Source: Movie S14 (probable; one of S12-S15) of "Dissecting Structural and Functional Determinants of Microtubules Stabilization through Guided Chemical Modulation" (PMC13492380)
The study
The authors make paclitaxel derivatives modified at position C7 and test how microtubules stabilized in different ways interact with motor proteins and Tau, in cells and with purified proteins.

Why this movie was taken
It belongs to a cell-free, single-molecule assay. Stabilized microtubules (porcine brain tubulin, 2% biotin-labelled; compound 1a if S14, otherwise GMPCPP, paclitaxel or 1b) are fixed to the glass of a flow chamber and seen without a label by interference reflection microscopy (dark lines on grey). Purified human kinesin-1 (constitutively active Kif5B 1-905-EGFP, 1.08 nM, with ATP) is imaged by TIRF (green). One panel, at room temperature; 300 ms exposures without delay for 1 min; printed clock 00:00:00 to 00:01:00; 159 frames. The microtubule image was taken before the video. Scale bar 5 µm.

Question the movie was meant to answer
How do single kinesin-1 motors behave on microtubules stabilized in this way: how often do they land, how long do they stay, and do they move, how far and how fast?

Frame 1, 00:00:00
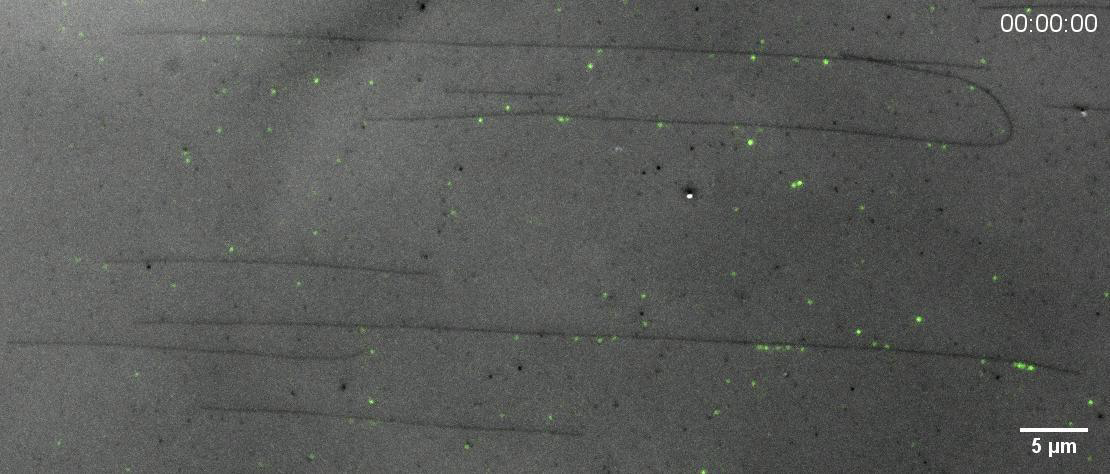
Dimeric kinesin-1 motors are meeting stabilized microtubules here, the simplest version of the track-and-motor system that hauls cargo through cells. This Kif5B construct lacks the end of the tail, including the autoinhibitory region, so it needs no cargo to become active. In other work, its two heads alternate along a protofilament, each 8 nm step costing one ATP, toward the plus end at several hundred nanometres per second, typically for about a micrometre before detaching. A stabilizer can alter the tubulin lattice that the heads grip, so the experiment asks whether landing, dwell, run length or speed depends on how the track was stabilized; which one was used here is uncertain.

At the start, motors already occupy the lattice sparsely: EGFP spots line several long, fixed microtubules, leaving most sites empty, as expected at about 1 nM. Their small, consistent offset below some tracks probably reflects image registration. Several motors sit close together near one end of the longest lower microtubule and farther back along it, which could mean queuing, preferred lattice or chance. Many spots lie away from any filament, probably motors or aggregates stuck to glass; the brightest may hold several molecules. A single frame cannot separate walking from stationary motors, or reveal microtubule polarity.

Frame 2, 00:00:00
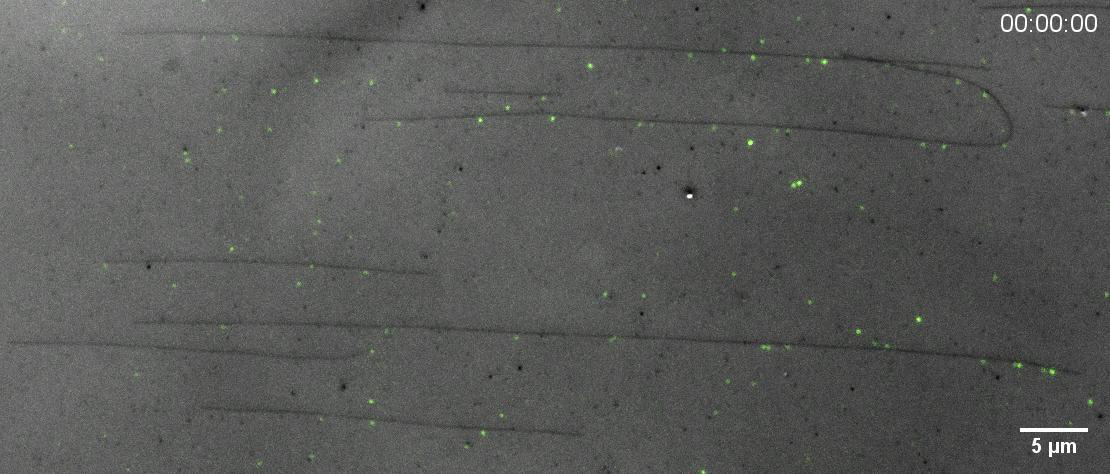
Kinesin motors on several tracks have shifted by about 1.5 µm, each along its own filament, so more time has probably passed between these two exposures than the unchanged clock second suggests. The shift runs one way on the longest lower and lowest filaments and the other way on the top filament and the hooked microtubule's lower limb, while off-track spots mostly stay in place, including the brightest. Drift or flow cannot do that, and chance unbinding and landing would not give one shared distance. At several hundred nanometres per second, 1.5 µm takes roughly 2 s, so part of the recording was probably skipped here.

On this reading, two motors have walked out of the tight group near the longest lower microtubule's end, one well toward the tip, which argues against a lasting queue. Others are gone from its middle, the row of close neighbours has thinned, and new spots appear, including a bright one on the lowest filament; release, bleaching and fresh landing can all contribute. A few on-track motors barely shift, so they may be paused or stuck. Direction is inferred only from the shared shift; following single motors must confirm it.

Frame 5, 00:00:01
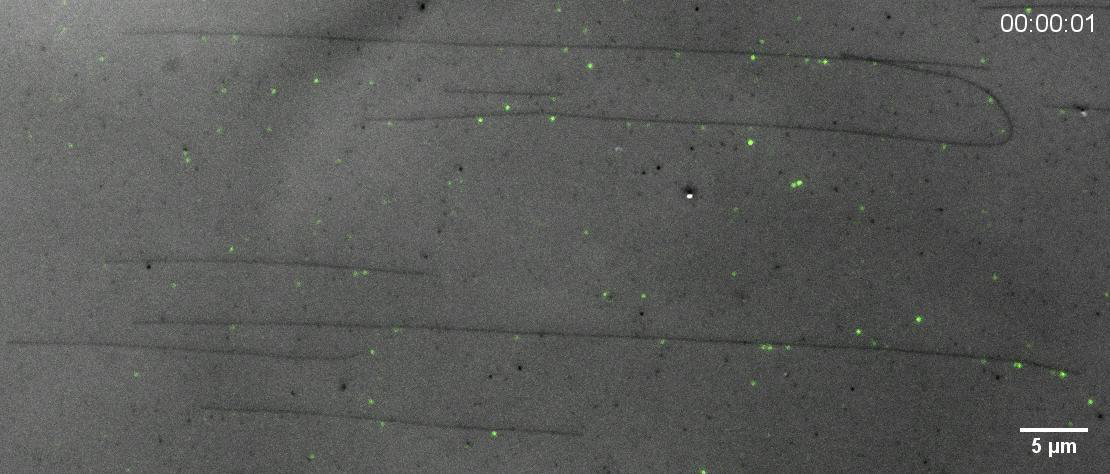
Individual kinesin-1 dimers can now be followed walking: identifiable motors step persistently one way along fixed tracks. The motor nearest the tip of the longest lower microtubule has advanced about 0.8 µm toward that tip in roughly 1.1 s, and motors on the lowest filament cover about the same distance in the same direction. That is about 0.7 µm/s, near 90 steps of 8 nm per second, in line with ATP-driven stepping elsewhere. On the hooked microtubule, one motor rounds the bend while others move away from it along the lower limb, agreeing with a single polarity. Since kinesin-1 walks plus-endward, these movements suggest where the plus ends lie, so the earlier doubt about direction is now largely resolved.

Another motor lands midway along the longest lower track and starts walking without visible delay. A close pair farther along barely moves, so those molecules are paused, inactive or caught on glass; their immobility cannot yet be blamed on the lattice.

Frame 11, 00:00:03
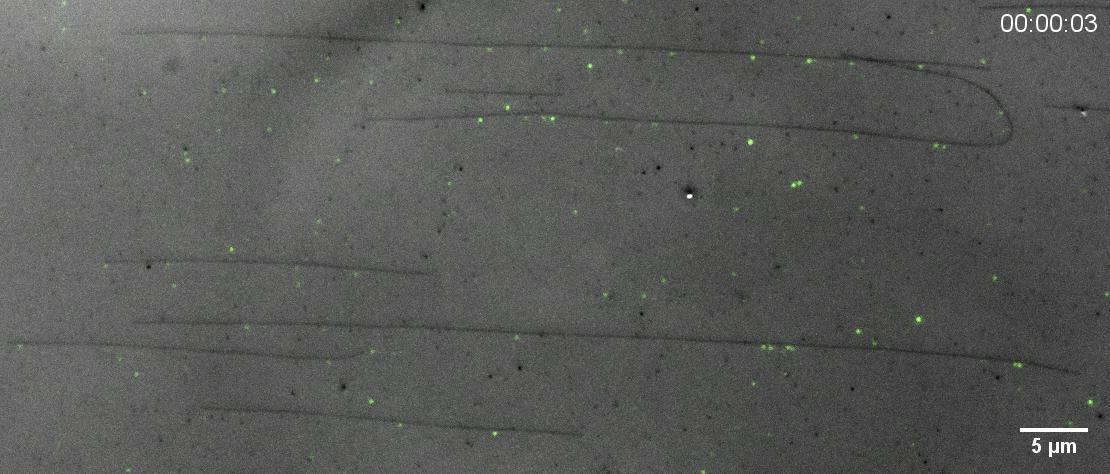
A kinesin-1 dimer completes its walk here: the leading motor on the longest lower microtubule steps steadily for about another 1.2 µm (roughly 0.6 µm/s), reaches the tip, dims and is gone by the next exposure. It shows no visible end dwell, so it probably ran out of tubulin and released, although bleaching could look the same. Its run was therefore cut by track length, and understates how far the motor could go.

The bright spot just behind never advances over the same lattice, and of the close pair farther back one holds still while the other only creeps. Because a neighbour walks normally, these are more likely impaired or glass-caught molecules than signs of a bad track. On the lowest filament, the bright motor that had just walked nearly 1 µm stops abruptly and stays put, so an immobile spot can also be a working motor that has stalled.

On the long top filament, a bright motor that had held still sets off the opposite way at about 0.6 µm/s, so its plus end probably points oppositely; flow or drift cannot explain both directions. On the hooked microtubule, one motor continues into the bend, and another separates from a stationary spot on the lower limb, having just landed or walked past it.

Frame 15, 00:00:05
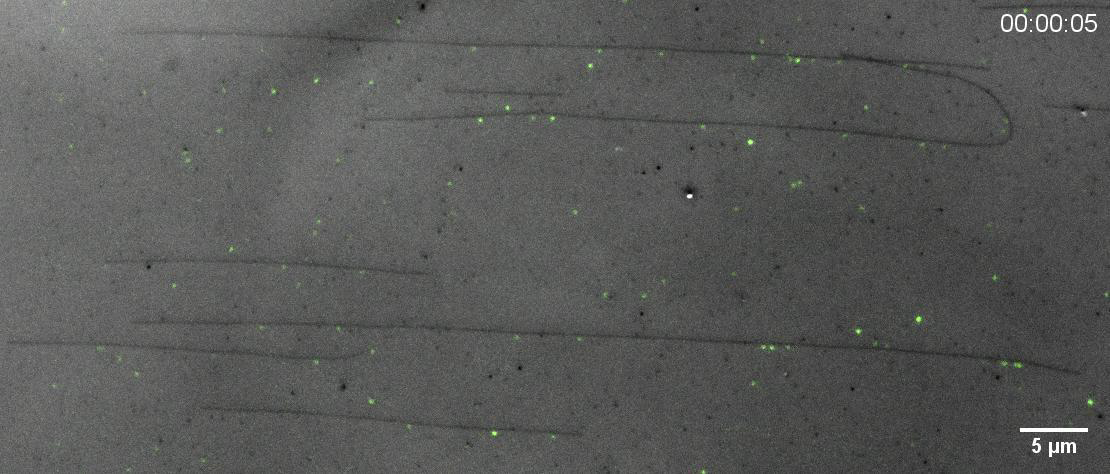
Several kinesin-1 dimers now walk the long top filament together, all toward the same end, which strengthens the case for a single polarity on that track. The bright motor there steps about 0.85 µm in 1.5 s (near 0.6 µm/s), and a dimmer one roughly 3 µm behind keeps pace, so their spacing hardly changes. That suggests each motor sets its own ATP-limited stepping rate, with little interaction at this sparse occupancy. The bright one's similar speed fits either one dimer or a small cluster. Late in the interval another motor appears just ahead of it and moves on, probably a landing from solution, while a spot farther along stays put and dims.

On the hooked microtubule, one motor continues around the bend without an obvious stall, and another leaves the stationary spot on the lower limb. A newcomer on that limb advances only about 0.2 µm in 0.75 s, perhaps pausing. Near the longest lower microtubule's tip, a motor now lies about 1 µm behind the stationary spot, a possible test of whether that spot blocks traffic.

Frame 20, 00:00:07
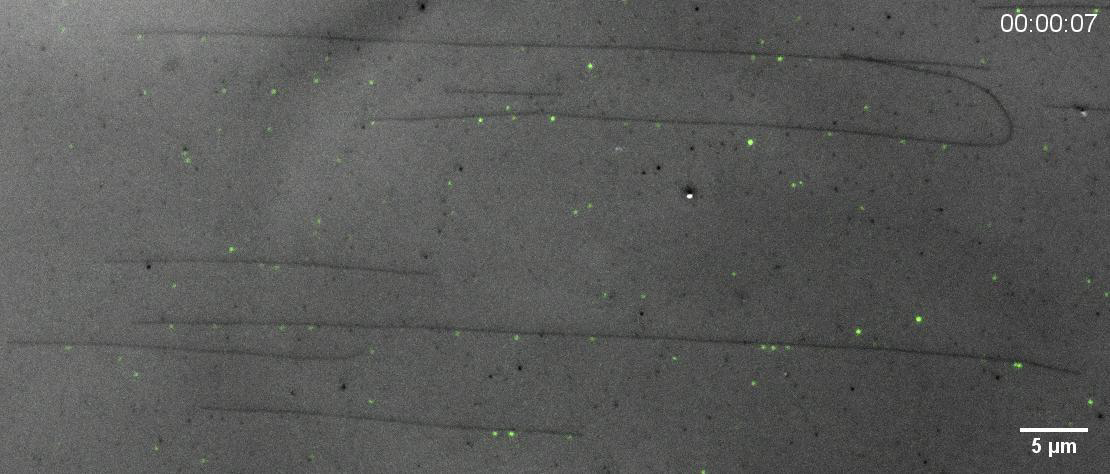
Two encounters between walking kinesins and immobile neighbours play out differently. On the lowest microtubule, a motor emerges from beside the bright motor that stalled there and steps about 1.3 µm tipward. The stalled motor keeps its brightness, and nothing walks in from behind; the spot brightens just before the new walker separates, so the mover probably landed there rather than splitting off. Near the longest lower track's tip, the trailing motor advances only about 0.8 µm in 1.9 s, closing on the stationary spot until the two nearly merge. It has neither clearly passed nor left, so a block remains possible; kinesin-1 tends to follow one protofilament, and a motor on another could slip by.

Elsewhere, stepping stays steady. The bright motor on the top filament covers about 1.3 µm (roughly 0.7 µm/s), but its dimmer partner just ahead vanishes mid-lattice, through release or bleaching. On the hooked microtubule's lower limb, walkers continue at about 0.6–0.8 µm/s and faint new spots appear, so landing continues alongside losses.

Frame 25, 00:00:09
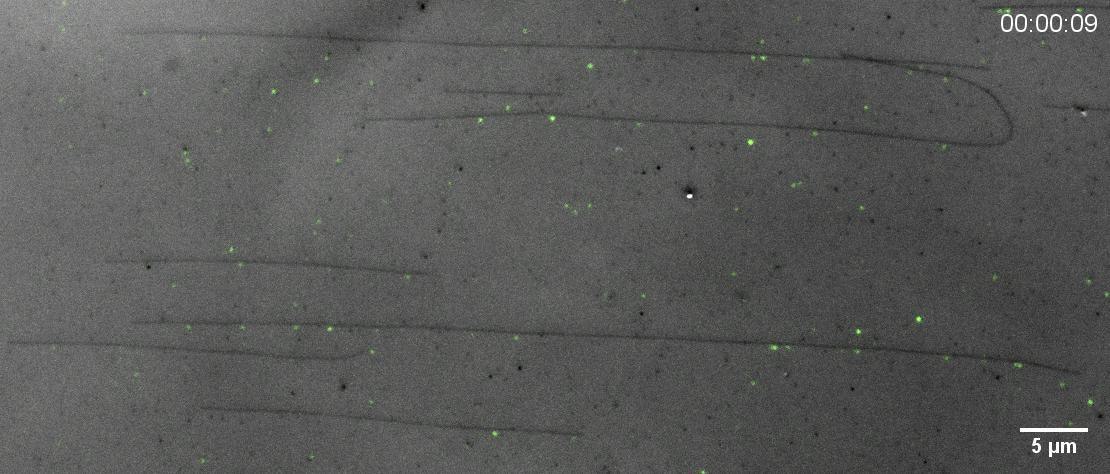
Kinesin-1 runs now end in mid-lattice, where track length cannot be the cause. On the lowest microtubule, the motor that left the stalled one walks about 0.8 µm more at roughly 0.7 µm/s, then vanishes more than 4 µm short of the tip. On the longest lower track, another covers about 1 µm at a similar speed and is lost well before reaching the immobile motor ahead. Each motor keeps pace until it vanishes, which fits both heads letting go together, though EGFP bleaching remains possible.

Behind that second loss, two motors advance about 1.0 and 1.4 µm, so their spacing widens slightly, as independent stochastic stepping would produce. Farther along, one of the close pair that has held still since the start begins to walk and draws level with its creeping partner, so it was paused rather than dead.

No motor is seen emerging past the stationary spot near the longest track's tip, and the merged signal dims; release or bleaching could explain this, so blocking stays unproven. On the top filament, the bright walker closes on another immobile spot, offering a second test.

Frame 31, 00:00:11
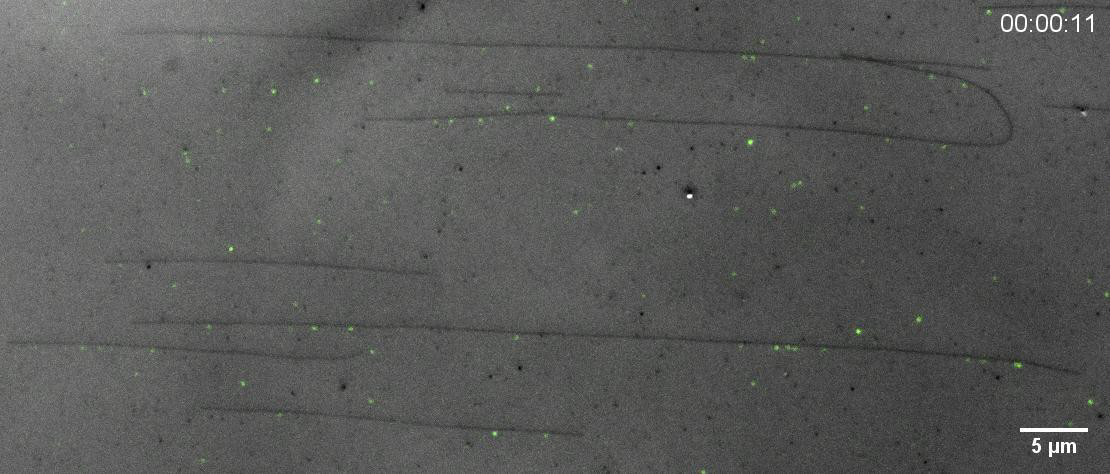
A walking kinesin-1 now appears to get past an immobile neighbour without a long stop. On the top filament, the bright walker closes on the stationary spot, the two merge for roughly a second, and then a motor emerges about 0.6 µm ahead while a spot stays behind. Overall progress is about 1.4 µm, near 0.6 µm/s, so little time was lost. The simplest reading is that the two occupied different protofilaments, or that the immobile molecule is glass-bound beside the track; an exchange, with one stopping and the other restarting, is less likely. On the longest lower track, the restarted member of the close pair also overtakes its creeping partner and another stationary spot ahead, keeping near 0.6–0.7 µm/s, so passing is not unique to one filament.

Other walkers on that track keep stepping at 0.6–0.7 µm/s, including both that trail the earlier loss, while two motors vanish mid-lattice. On the hooked microtubule, two spots appear nearer the free end of its lower limb; the farther one is too far ahead to have walked from the stationary spot there, so it probably landed.

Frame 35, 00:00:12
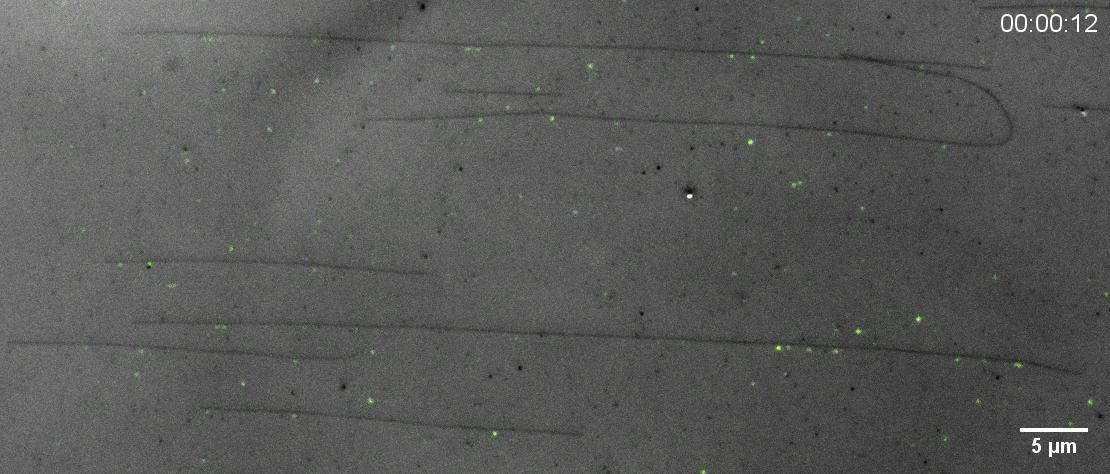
Kinesin-1 reads the polarity of each microtubule separately, even where two lie only a micrometre or two apart. On the long filament just below the longest lower track, a motor steps about 0.9 µm in 1.5 s, while a motor on the longest track covers a similar distance the opposite way, so the neighbours are probably antiparallel. On the shorter filament above them, a newly bound motor begins walking against the longest track's traffic, in the same direction as on the filament below it; another spot near its likely plus end stays put, perhaps lingering there or caught on glass.

Turnover remains quick: two motors in the starting quarter of the longest track fade out mid-lattice within a second, one perhaps continuing as a much fainter spot, while a newcomer near the lowest filament's starting end advances at only about 0.4 µm/s. A motor ahead on that same filament keeps about 0.6 µm/s, making a lattice-wide slowdown unlikely.

On the top filament, the motor that emerged past the stationary spot walks another micrometre, strengthening the case for bypass.

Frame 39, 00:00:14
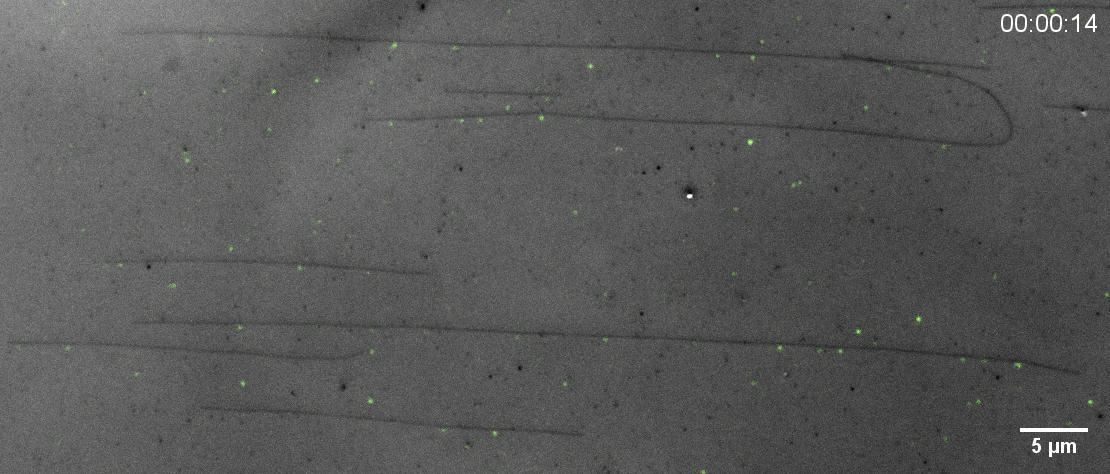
Not every lost signal is a kinesin ending a run. A motor stuck to glass away from any filament holds steady and then vanishes in one exposure, as does a stationary motor on the longest lower track beside the creeping one left from the close pair. Under continuous illumination, EGFP bleaching probably explains some of this, so measured dwell times and runs may be underestimates, though desorption is also possible. The creeping motor has crossed only about 1 µm since the start, near 0.06 µm/s, and now dims; it may be partly impaired or dragging on glass.

On the hooked microtubule, the brightest on-track motor, stationary for 13 s, suddenly starts to walk, so a long stop need not mean a dead motor. Ahead of the creeping motor, stepping is less even than before: one motor covers about 0.8 µm, while the next advances about 0.3 µm and stalls, narrowing their gap from 2.0 to 1.5 µm. They are still too far apart for contact to explain the stall.

Elsewhere, motors on the top and shorter filaments keep near 0.6–0.7 µm/s, again arguing against a general slowdown. A new motor appears on the lowest track, probably a landing.

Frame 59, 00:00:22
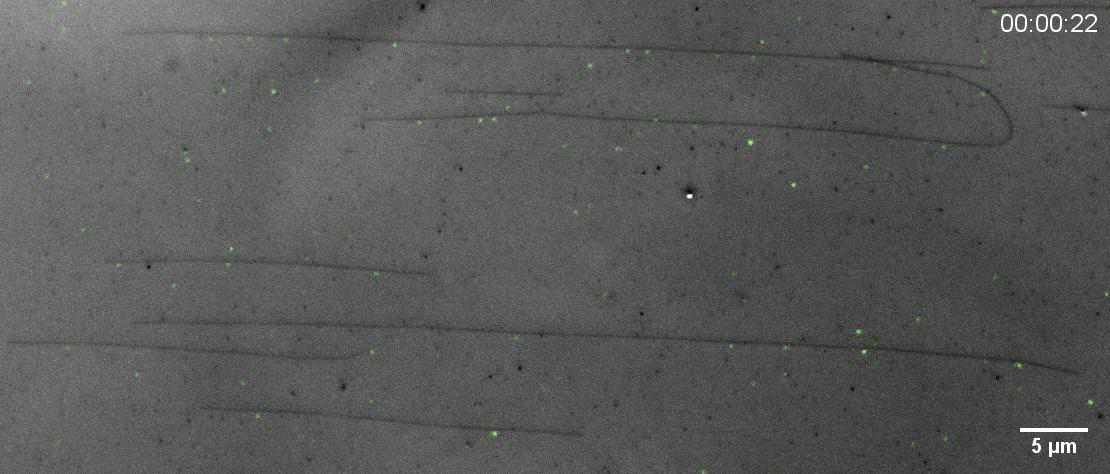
Kinesin-1 motors can catch each other up, and here one meeting becomes a pile-up. On the longest lower track, the motor that had nearly stalled resumes, covering about 1.7 µm in roughly 4 s, then stops for the remaining 4 s. Its follower keeps about 0.65 µm/s, closes the 1.5 µm gap and merges with it. The merged spot is brighter than either and neither motor emerges, so the leader is probably blocking its neighbour. Because the follower walked normally up to that point, a local cause is likelier than a poor track: perhaps a lattice defect, an obstacle, or a head stuck to glass.

Stops and starts also occur elsewhere. The motor that got past its neighbour on the top filament halts at the start of this interval and never resumes, whereas the one that had stalled on the hooked microtubule pauses again for about 2 s, then walks more than 3 µm at about 0.6 µm/s. On the lowest microtubule, a newly bound motor holds still for about 3 s.

Bleaching now has better support: a bright glass-bound spot beside the longest track drops abruptly to about half its signal, yet stays in place, as expected if some of several EGFPs bleach.

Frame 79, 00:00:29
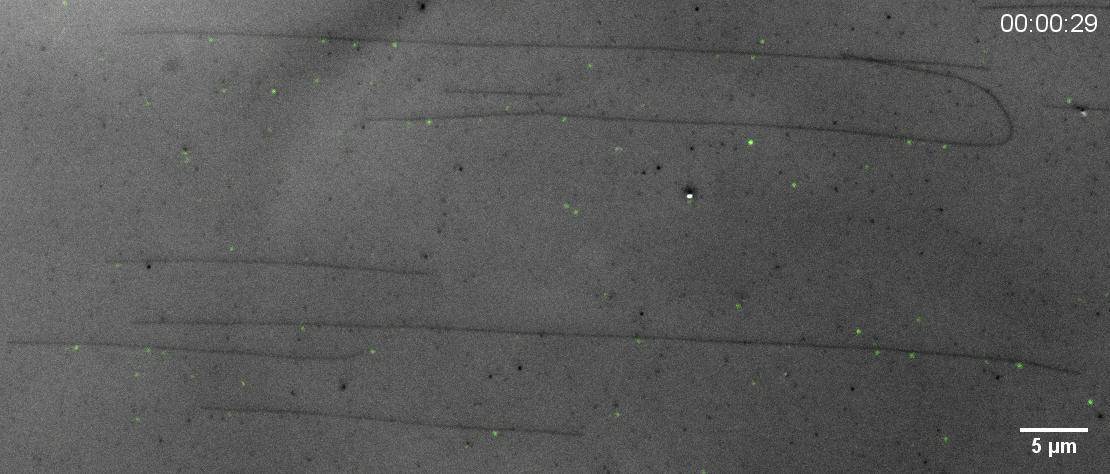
The pile-up on the longest lower microtubule ends with both stalled kinesins walking off together. The pair stays put for about 2 s more. A dimmer spot then appears about 0.9 µm ahead, while the pair keeps nearly all its brightness, so this is probably a third motor that has just landed and stuck. The pair restarts slowly, merges with the newcomer and emerges beyond it, briefly drawn out as if two motors were side by side, while the newcomer stays still. The pair covers about 2.5 µm past it at 0.7 µm/s or slightly more. The merging cost no visible stop, probably because the motors used different protofilaments or the newcomer sits on glass. What released the stall is not visible; two coupled motors may pull free of a snag more easily than one.

On the hooked microtubule, the motor that had stalled for 13 s walks about 5 µm at 0.65 µm/s and crosses a stationary spot without pausing. A bright glass-bound spot fades over several seconds and then recovers in place, which suggests EGFP blinking or replacement at that site, so some mid-lattice losses could be temporary. The bright stalled motor on the lowest microtubule dims but stays, fitting partial bleaching.

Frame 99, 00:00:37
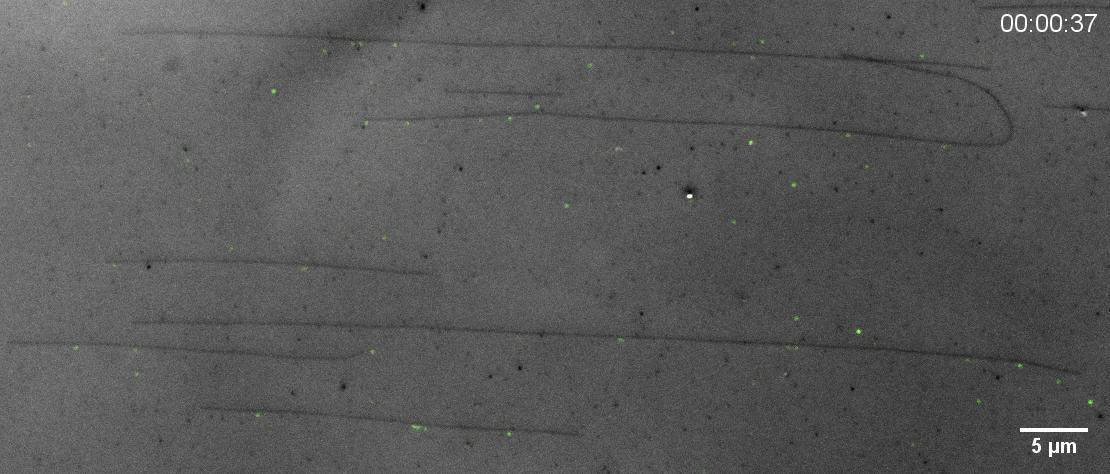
The motors that left the pile-up keep walking along the longest lower microtubule, covering more than 4 µm at about 0.6 µm/s. Their run since passing the stuck newcomer is now about 7 µm, well beyond the one or two micrometres typical of kinesin-1 (2.1 µm in PMC6783262). Near the end the signal resolves into a leader and a fainter spot about 0.5 µm behind, as expected if two motors had been travelling together; motors moving as a team release less readily than one. The newcomer stays still for 5 s, then disappears.

On the lowest microtubule, motors walk in at about 0.5 µm/s and gather mid-lattice into a bright, elongated group, probably queuing behind a slow one. Farther tipward, the bright motor stalled there for about 31 s starts again, advances nearly 1 µm, pauses for about 3 s and then moves on. Its continuous track shows that it was a stalled motor, not a dead one.

On the hooked microtubule, a motor follows the bend at about 0.5 µm/s before vanishing there, while the long walker on the lower limb stops again about 3 µm short of the free end. Some glass-bound spots brighten in place, so bleaching alone cannot explain their fluctuations.

